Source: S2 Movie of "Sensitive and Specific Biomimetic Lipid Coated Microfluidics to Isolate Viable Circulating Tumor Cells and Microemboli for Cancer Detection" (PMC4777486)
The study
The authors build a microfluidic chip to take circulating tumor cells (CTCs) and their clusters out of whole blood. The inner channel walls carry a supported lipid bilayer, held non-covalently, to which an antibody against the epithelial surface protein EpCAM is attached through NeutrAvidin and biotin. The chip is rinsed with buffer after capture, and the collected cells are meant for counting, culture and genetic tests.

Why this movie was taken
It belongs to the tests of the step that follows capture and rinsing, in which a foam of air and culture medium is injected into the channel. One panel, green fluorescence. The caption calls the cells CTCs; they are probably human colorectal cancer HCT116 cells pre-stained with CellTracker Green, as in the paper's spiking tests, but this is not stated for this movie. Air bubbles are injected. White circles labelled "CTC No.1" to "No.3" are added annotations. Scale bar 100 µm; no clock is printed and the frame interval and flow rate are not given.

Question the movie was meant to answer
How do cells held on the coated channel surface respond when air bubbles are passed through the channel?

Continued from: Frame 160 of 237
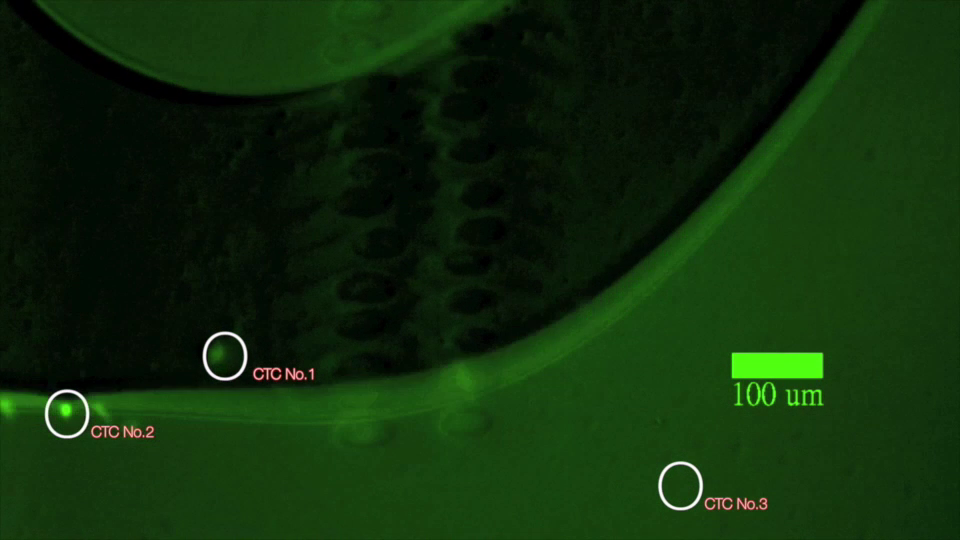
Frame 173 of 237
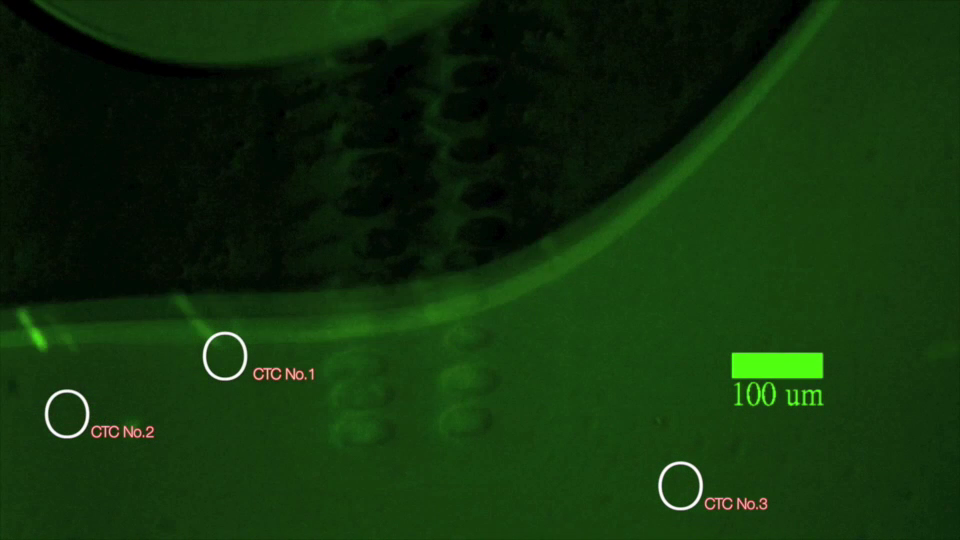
All three marked cells have now left their capture sites. In one abrupt step the interface advances about 95–100 µm and crosses No. 1 and No. 2, leaving liquid but no cell at either place, and then nothing more moves. No. 1 shifted only slightly under air and is lost as the edge crosses it, further evidence that the moving contact line strips cells. In bacterial films too, a contact line left by an air bubble scraped cells off a surface that strong flow alone had not rearranged [PMC5460265].

No. 2 probably forms the bright streak on the rim, with a caught neighbour fainter beside it; a faint streak starting near No. 1's site is probably No. 1. These parallel streaks, about 45–60 µm long, span the blurred rim, so they look like cells moving with it during exposure rather than stretched or burst cells.

The dim, diffuse cell near No. 2 is an exception: it lies in liquid again at its old place and with its old brightness. It may sit on the opposite wall, where a liquid film could have protected it, although it could also be stained material outside the bubble's reach.

Capillary force on a cell can reach hundreds of nanonewtons, whereas single antibody bonds or lipid anchors typically fail at tens of piconewtons or somewhat more. Many bonds could thus yield together, but whether lipid left too remains unseen, as does viability.

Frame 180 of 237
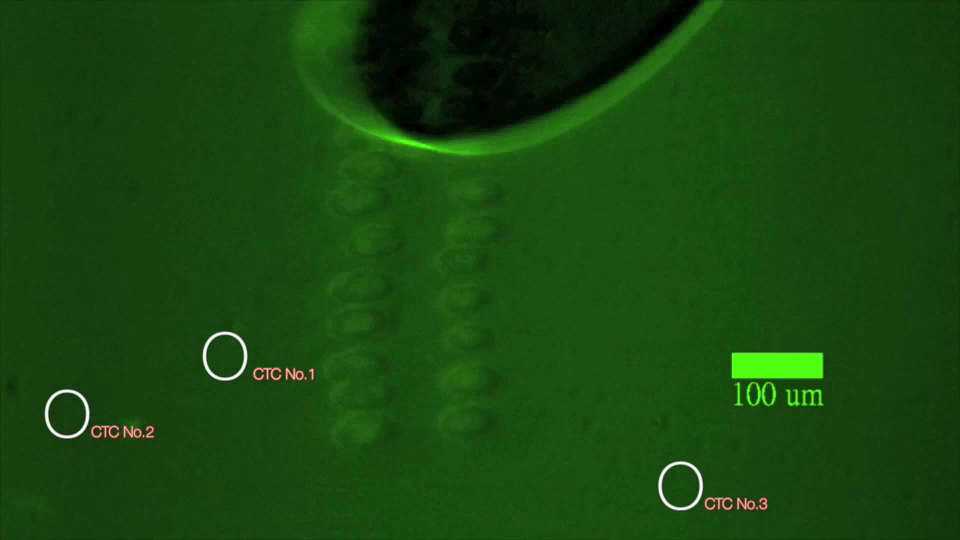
The bubble edge finishes clearing the brightly stained captured cells from the view: it advances in two abrupt steps, at the start and end of the interval, and leaves only the dim, diffuse cell near No. 2 in its old place. In the first, about 100 µm, a close pair of streaks rides on the rim. One is displaced from No. 1's former streak along that streak's own axis, so it is probably No. 1 being carried; No. 2 would then have left the view on the same path.

The interface also seems to drop a cell. A small bright spot, faint at the rim's inner edge in the last interval, stays in nearly the same place as the edge moves on and is left in the liquid. No stained cell lay there earlier, either in liquid after the first surge or under air, so this is probably a released cell that the rim brought in and let go, not one that resisted stripping. By the current frame it is gone, so it had at most a weak, brief hold, and flow of the returning liquid probably took it.

The bright arc on the shrunken bubble could be caught cells or overlapping rims. No cells return to the marked sites, and recovery and viability remain unshown.

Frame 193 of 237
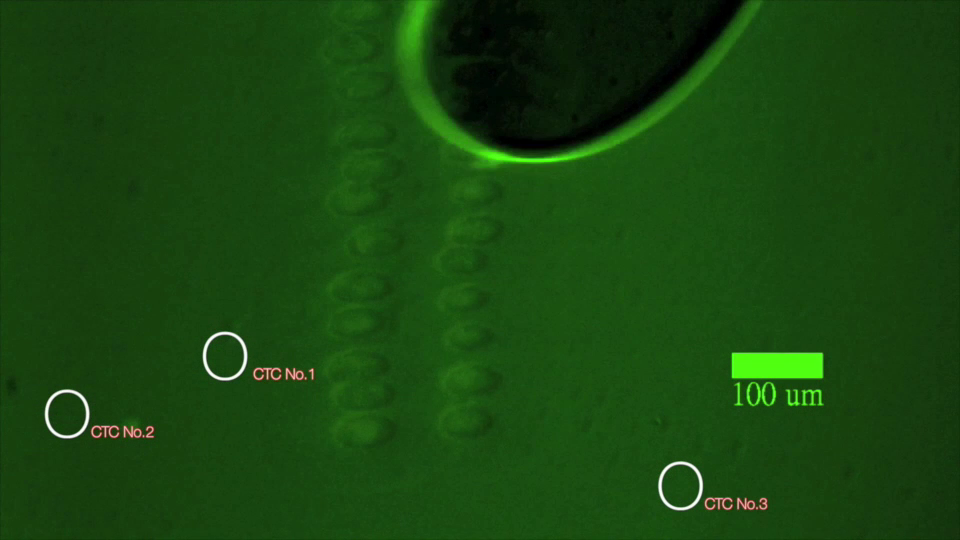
The capture surface stays cleared of the brightly stained cells as the bubble's side margin withdraws further. In a single step about midway, that margin retreats roughly 110–120 µm across the ovals, while its lowest edge barely shifts, so liquid refills from the side. It uncovers more fixed chip structures but no further stained cell, so any cells once there had already gone or were carried off with the edge.

The bright arc moves with the lowest part of the rim and is mostly smooth, as overlapping rim images would be. A small knot with a short outward tail has however appeared on it. This could be a cell held at the interface, or the rim bending over a chip structure, and one exposure cannot separate the two.

The dim cell near No. 2 is still in place, but no cell settles back at sites No. 1 to No. 3. Released cells have therefore not been recaptured within this view, probably because flow took them away. A bilayer stripped of antibody would also recapture poorly, but the lipid is unlabelled, so its state remains unknown.

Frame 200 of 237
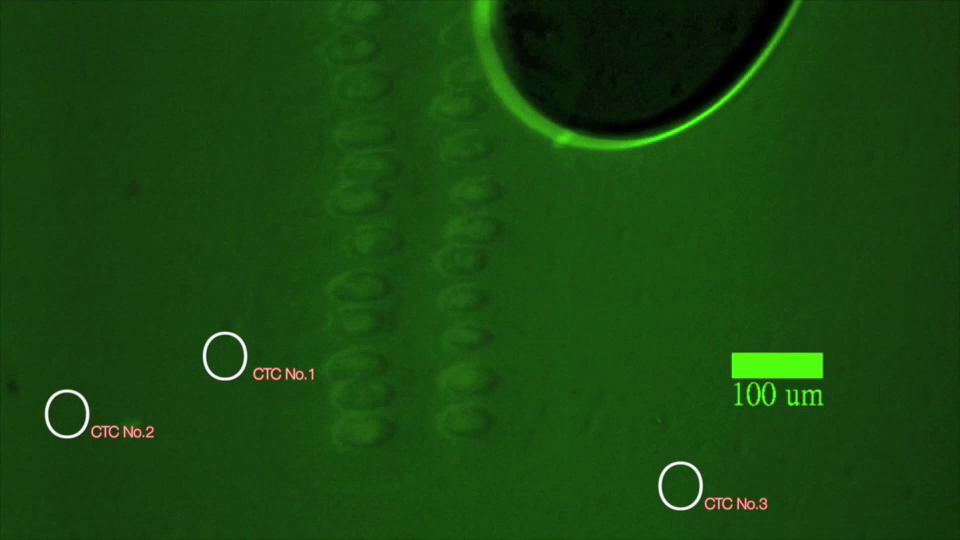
The withdrawing air–liquid interface is probably still carrying cell material away. The knot with its short outward tail rides on the lower rim through two steps, at the start and end of the interval, moving about 55 µm and then roughly 35 µm. Because it travels with the rim, it is unlikely to be a fixed chip structure distorting the edge. A cell or stained fragment held by surface tension now seems more likely, although a moving rim distortion remains possible; the smooth part of the arc can still be rim optics.

The retreat uncovers more fixed chip structures but no stained cells, and sites No. 1 to No. 3 stay empty; only the dim, diffuse cell near No. 2 keeps its place. Released cells are therefore not visibly settling back. Whether the knot is a viable cell, or includes lipid lifted from the wall, cannot be seen.

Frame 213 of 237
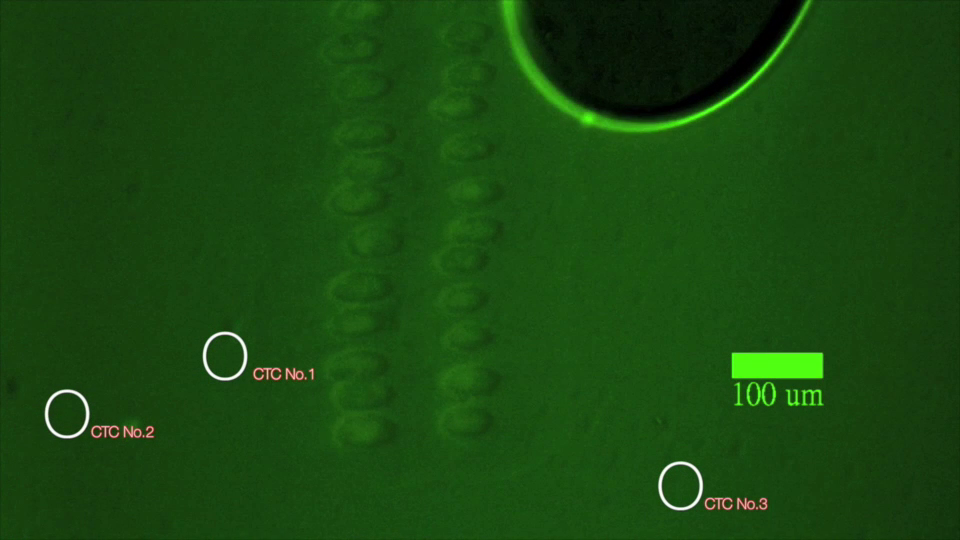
One cell is probably still riding on the withdrawing air–liquid interface. In a single step about midway, the bright knot moves roughly 35–40 µm with the retreating rim, keeping nearly the same place along it, and becomes a compact round spot about 10–17 µm across. That is close to the size of the captured cells. Its short tail vanishes as the rim itself sharpens, so the tail was probably motion blur, and an intact cell now seems likelier than the stained fragment I allowed earlier. Surface tension can hold a cell at such an interface once its surface bonds have failed, which would explain why it does not lag behind in the liquid. Its compactness and retained dye argue against lysis but do not prove viability.

No new stained cell appears in the refilled liquid or at sites No. 1 to No. 3, and the dim cell near No. 2 is unchanged, so there is still no visible recapture. Whether lipid travels with the cell remains unknown.

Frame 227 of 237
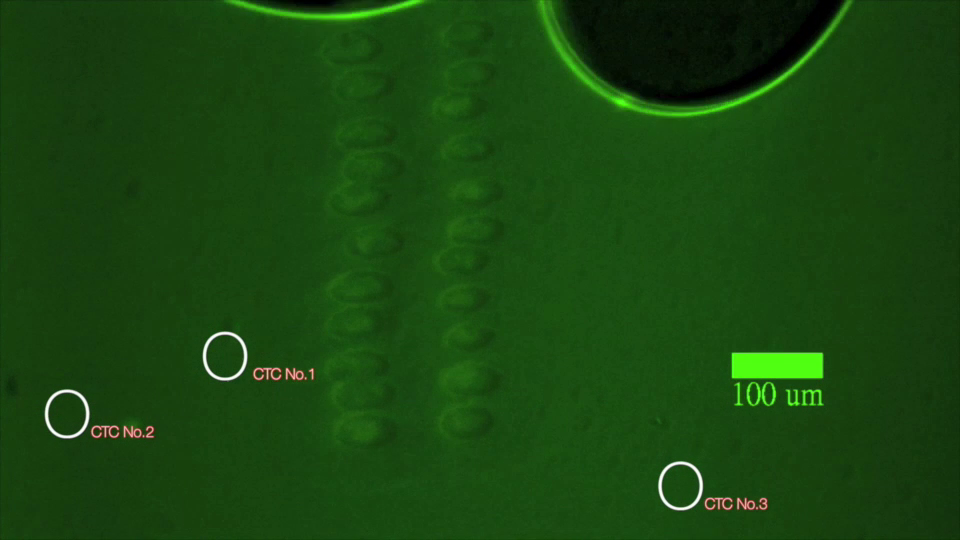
One cell is probably still held on the retreating air–liquid interface. The bright knot moves with the bubble's rim in three steps, at the start, middle and end of the interval, of roughly 20, 8 and 15 µm, and keeps much the same place along it. Such persistence fits a cell trapped by surface tension. For most of the interval, however, the knot is a thin thickening drawn out along the sharp rim, so its earlier roundness is weaker evidence for an intact cell than I said. It could be a cell seen through the curved meniscus, or stained material spread along it.

A second broad, curved air front enters over the end of the rows of ovals at the middle step and advances slightly at the end. It is smooth and carries no obvious cell, as expected over a surface already largely cleared. No stained cell has settled at sites No. 1 to No. 3 or elsewhere in the liquid, where only the dim cell near No. 2 still holds its old place; whether the bilayer survives there remains unseen.

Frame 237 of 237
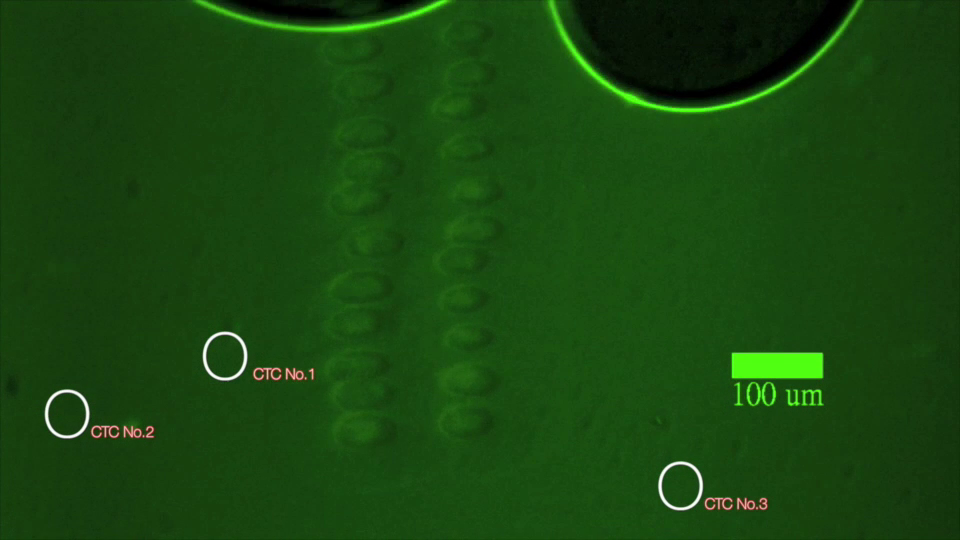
The capture surface ends the movie cleared of all eight brightly stained cells, with one cell or piece of stained material probably still trapped on the withdrawing air–liquid interface. That bubble shifts once, late in the interval, by about 13 µm, and the knot moves roughly 11 µm with it. The rim, doubled before by blended exposures, is now single and sharp, yet the knot persists as a short thickening, so overlapping rim images do not explain it. The second air front advances about 14 µm at about the same time and carries no obvious cell.

No stained cell sits at sites No. 1 to No. 3. The dim, diffuse one near No. 2 remains at its starting place and brightness, so if it is a cell, perhaps on the opposite wall, the foam did not free everything. Overall, the bright cells withstood the earlier surge, one probably left as air arrived, and the other seven stayed under air until the returning interface crossed them. Capillary force is therefore the likeliest releasing agent, with liquid drag able to help. Whether EpCAM–antibody bonds broke or lipid lifted off with the cells, and whether the cells survived, this movie cannot show.

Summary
The cells are probably held by many reversible EpCAM–antibody bonds to a fluid lipid bilayer, which itself rests non-covalently on the wall. Times are frame numbers, as the real interval is unknown. From frames 1 to 92 the eight round, brightly stained cells and one dim one kept their places in still or slowly, steadily drifting liquid. Around frame 100 a surge displaced or replaced the nearby bubbles without visibly moving a cell. Between 107 and 114 a large bubble covered the cells, and one unmarked cell between the ovals and No. 3 vanished, probably released. The other seven bright cells stayed under the air, and their dimming was probably optical. Liquid then returned behind the bubble's margin. That margin crossed No. 3 at frame 140, and the cell was gone by 153. It reached No. 2 at about 160, when No. 1 had also shifted slightly, and by 173 both had left their sites, with bright spots and streaks travelling on the rim. All the bright cells were gone by frame 180 and none had resettled by 237, but the dim one stayed in place throughout. Capillary force at the moving interface is the likeliest releasing agent, with drag possibly contributing.

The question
The movie answers this partly. Captured cells resist a surge, mostly stay under air, then leave as the returning interface crosses them. Frames 1–100 show retention, 107–114 one probable loss as air arrives, 114–133 persistence under air, 140–153 the loss of No. 3, 160–173 the loss of No. 1 and No. 2, and 180–237 a surface without recapture. That all three marked cells left is clear. That surface tension did it is well supported, but repeated and blended video frames hide the moments of detachment. In the paper's companion movie of liquid flow without foam, the two marked tumor cells stayed within about 15 µm of their places as the printed rate rose from 4 to 50 ml/h, while three marked white blood cells left. Flow alone therefore releases such cells poorly, although the local speed here is unknown and may not match. Whether the bilayer lifted off, and whether the cells were recovered alive, is not shown. Other work describes air foam as disrupting antibody-bearing bilayers to release viable cells, but it also freed 74–90% of captured HCT116 cells from antibody-coated polymer nanofibres without a bilayer, by a mechanism not fully understood [PMC6379968], so lipid lift-off is not required for release.

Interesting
1. Seven of eight bright cells survived the air front's arrival but left when liquid returned. The first crossing may have weakened the bilayer, or rewetting may pull harder. I am confident of the sequence but unsure of the cause. Fluorescent lipid, high-speed imaging and separate drying and rewetting passes would test this.

2. Released cells seem to ride on the interface: three spots moved with it by frame 160, one spot was apparently dropped in the liquid at about 174 and gone by 180, and one knot persisted from 187 to 237. Surface tension may trap cells there, exposing their membranes to air and perhaps damaging them. Transport by the rim is fairly likely, but the knot's identity is uncertain. Viability dye and a membrane-bound lipid label, followed to the outlet, would show damage and whether lipid travels too.

3. The dim, diffuse cell near No. 2 outlasted both the air and the returning interface, with unchanged place and brightness. It may sit on the opposite wall under a protective liquid film, hold more tightly, or not be a cell in the channel at all. Its persistence is clear; its identity is not. Focusing on both walls before and after foam, with a nuclear stain, would test it.

